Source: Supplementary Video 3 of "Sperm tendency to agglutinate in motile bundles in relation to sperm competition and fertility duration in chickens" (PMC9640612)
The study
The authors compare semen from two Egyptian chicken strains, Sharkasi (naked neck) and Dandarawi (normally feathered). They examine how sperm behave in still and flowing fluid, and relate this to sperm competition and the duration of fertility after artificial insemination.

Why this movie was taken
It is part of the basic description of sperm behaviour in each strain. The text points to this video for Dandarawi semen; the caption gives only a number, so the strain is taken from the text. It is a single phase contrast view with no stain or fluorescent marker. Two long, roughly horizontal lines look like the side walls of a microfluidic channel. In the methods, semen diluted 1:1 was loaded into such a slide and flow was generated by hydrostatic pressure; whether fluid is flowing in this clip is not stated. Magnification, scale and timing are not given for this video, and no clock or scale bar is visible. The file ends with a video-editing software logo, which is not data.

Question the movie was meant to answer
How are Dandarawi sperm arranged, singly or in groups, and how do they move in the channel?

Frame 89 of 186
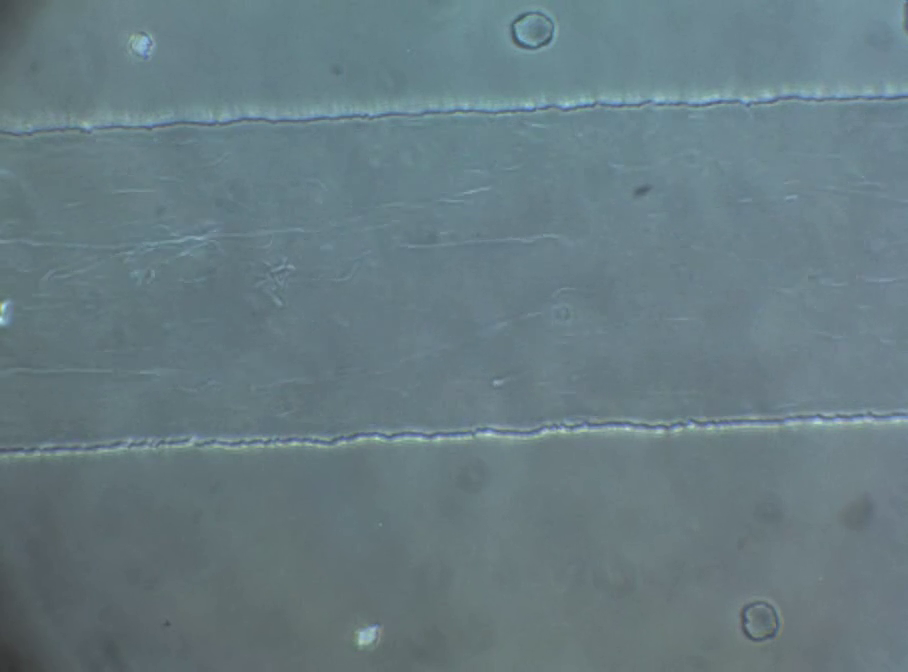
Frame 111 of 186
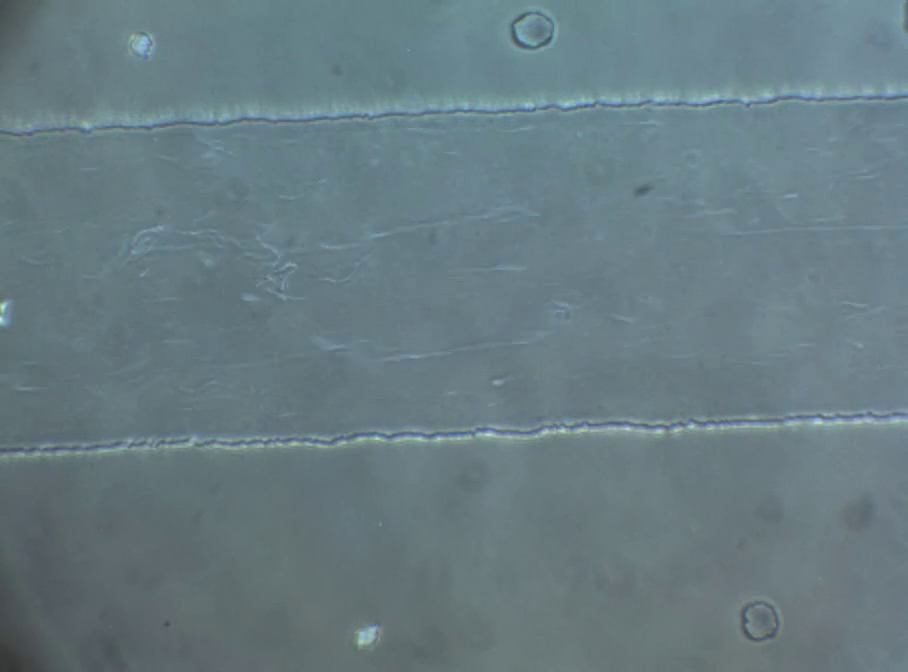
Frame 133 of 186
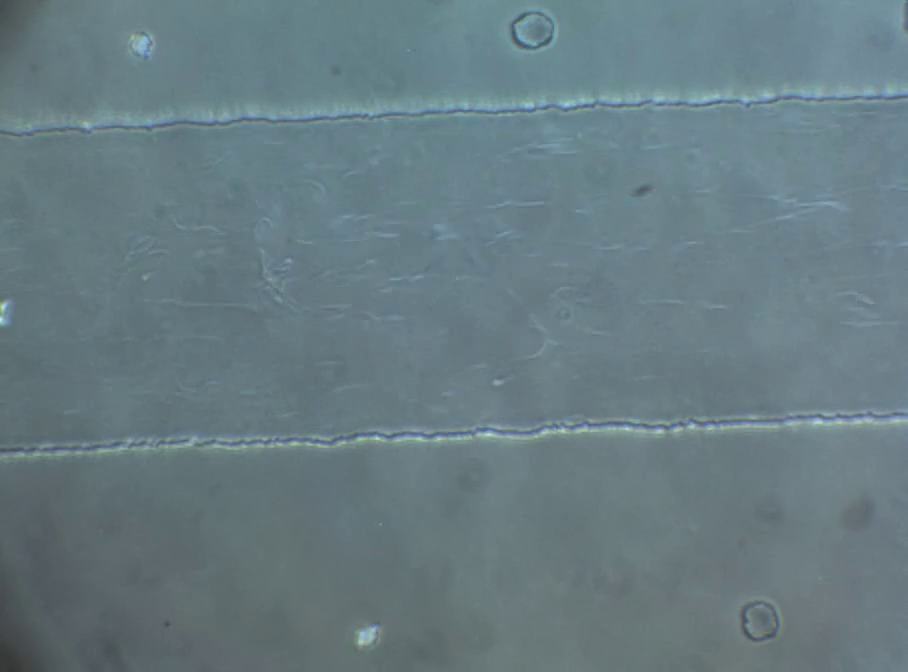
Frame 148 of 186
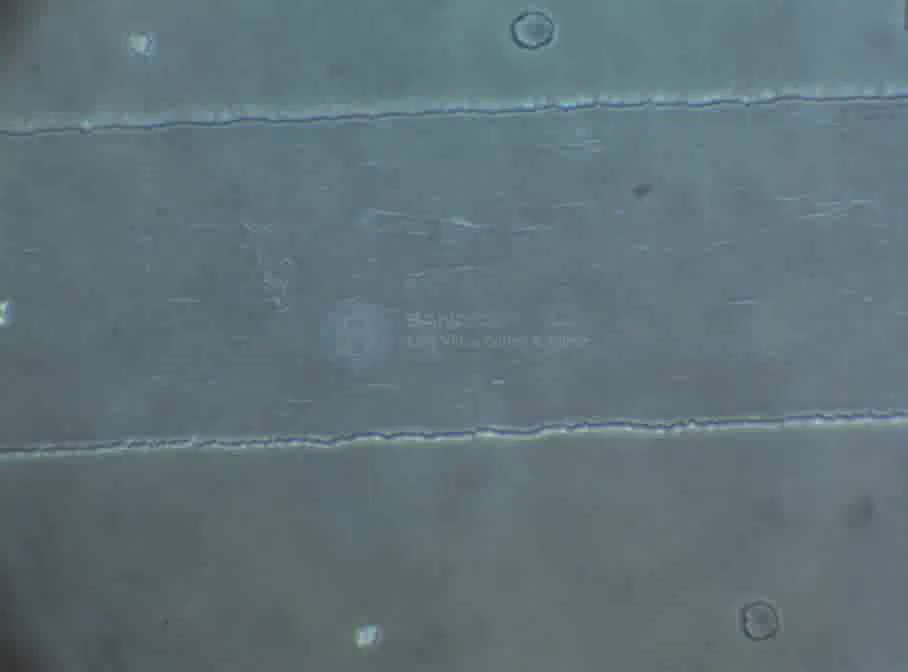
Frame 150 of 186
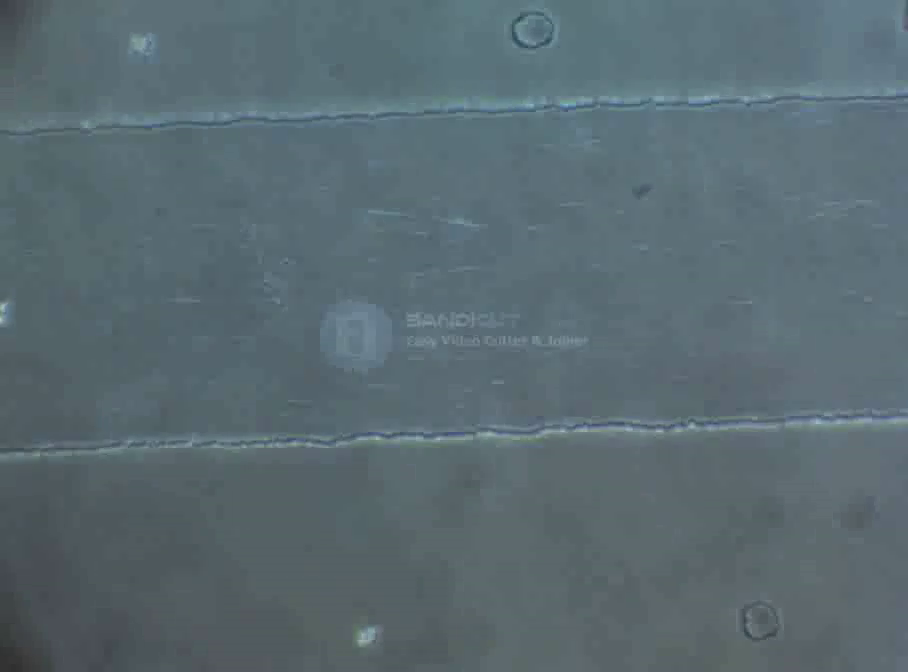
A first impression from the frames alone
A flared sperm bundle snags, breaks up, and one piece moves across the streamlines. Seen: a bundle with a splayed rear and a long thin leading strand reaches the ring-shaped body, slows while free sperm keep flowing, piles up and separates into curved pieces. One piece then moves toward the strand nearer mid-channel, at least as fast sideways as downstream. Established: steady flow between parallel walls does not carry passive objects sideways this fast. Inference: the breakup suggests weakly joined sperm rather than single long cells. The crossing needs a taut link to other threads, a local disturbance around the snag, or active swimming by the group. It is the strongest candidate for sperm-generated movement in the clip, but the cause is unresolved.

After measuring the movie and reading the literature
Snagged sperm bundle splits; a piece slides sideways
In one event, a bundle of rooster sperm carried along a tiny channel catches by a fine thread near a fixed ring-shaped body, piles up and comes apart, and one piece slides sideways about a quarter of the channel's width, probably moved by bent flow and sticky links rather than by its own swimming.

The cause of the sideways motion is untested: tracer beads, immobilised sperm or a focus series would be needed. The event itself is real, but it is one event in one movie.

A Dandarawi sperm bundle with a splayed upstream end rides the current at about 17 pixels per frame. Near the fixed ring-shaped body it slows to 4-10, and a fine thread to that body is visible in frames 114-121. Before this, 15 of 16 feature starts tracked past the same place were not slowed, and other sperm keep passing at 15-20 pixels per frame. The bundle piles into a slow hub, and separate curved pieces are visible by frames 123-128.

One hooked piece then crosses the channel. Forward and backward tracking agree, and it is one object until about frame 131, moving 5.6 pixels downstream and 4.7 sideways per frame. Among 201 twelve-frame chains only those on this piece or its parent exceeded 3 pixels per frame sideways.

Two measurements go against the first reader's view that the flow cannot do this. Behind the tangles, sperm already drift toward mid-channel at 1.5-2 pixels per frame before the event. During it, a faint neighbour swept along at 14-15 pixels per frame also moves sideways at 3.2-4.5, and a second fragment follows at 4-6. A local disturbance could therefore supply much of the crossing. Against that, the median of 54 fast neighbour starts is only 0.75, so any disturbance is narrow, and the faint neighbour is not a clean tracer.

I favour a mechanical account: the bundle is held at its downstream end, folds under the current, and the held-back piece is carried sideways. The rotation about the hub, and the arm seen to about frame 123, fit this. It does not explain why the piece speeds up later; a sticky link to the tangles or strand may pull it, but none is resolved. Swimming would require about 94 micrometres per second, above published bundle and lone-cell speeds, if scale and real-time playback are as inferred. Weak joins between sperm fit the break-up, but single cells are not resolved.

The source paper reports sticking to walls and stationary objects, and uses this video only to show thinner, fewer bundles. The nearest paper, PMC9338266, describes sticking to debris and joining of threads in Sharkasi, not break-up and transfer in the passages read. None of 5 other movies repeats the sequence, and only Video 1 is comparable. This is a measurable instance of known stickiness.

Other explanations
1) Elastic pull by a taut link to the tangles or mid-channel strand as the main cause (about 15%): for, faster approach at the end, arrival at the strand, a loose tangle fibre close to the piece in frames 127-131, and a second fragment following; against, no continuous thread to it is resolved. 2) Active swimming as the main cause (about 7%): for, live semen, and splayed free heads drive Sharkasi bundles in PMC9338266; against, about 94 micrometres/s sideways if the channel is 200 micrometres and playback is real time at 30 frames/s (neither stated for this file), versus published bundle VSL-VCL 26-31 and lone-cell VCL 68-82. Not excluded because timing is unverified. 3) Different threads followed in successive frames (about 2% before frame 131): forward and backward tracks agree and the kymograph is continuous. 4) Compression or frame artefact (about 1%): event spans ordinary frames. The standing tilt alone, without extra disturbance, is too small (-1.5 to -2 against -4.7).

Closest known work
Nearest: PMC9338266 (opened), same laboratory, Sharkasi sperm, 200 x 20 micrometre channel. Same: bundles stick to walls, debris and each other under flow and resist being swept away; it also cites random dissociation of agglutinated sperm as a route out of storage. Differs: the passages read show joining and growth, dispersing only after hours; none shows a snagged bundle coming apart in flow with a piece crossing, nor Dandarawi. Left as new: one filmed, measured case of that. PMC5687761 (passages opened): passive hydrogel filaments bend, buckle and migrate across flow; free, non-living, not snagged. PMC9591104, PMC9535079, PMC5466690: search openings only, bull sperm bundles or clusters, no snag break-up mentioned there.

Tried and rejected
My first reading, that background tilt gives only a quarter to a third of the sideways speed and that nothing else crosses as fast, was too strong: the 12-frame control missed short-lived neighbours, and 5-frame chains found two. All-pixel velocimetry locked on to static background and was replaced by high-pass images with moving displacements only; its 112-132 estimates near the piece include the piece and are not used. Blob tracking lost the piece. Drift, frozen frames and keyframe jumps rejected. A second oblique strand passes through the pile in frames 110-132 and was not counted as a fragment. Diffuse blocky light near the piece in frames 120-128 may be compression and is not taken as a link. Front-strand and late hub matches are weak (0.44-0.73 in places) and used only qualitatively.

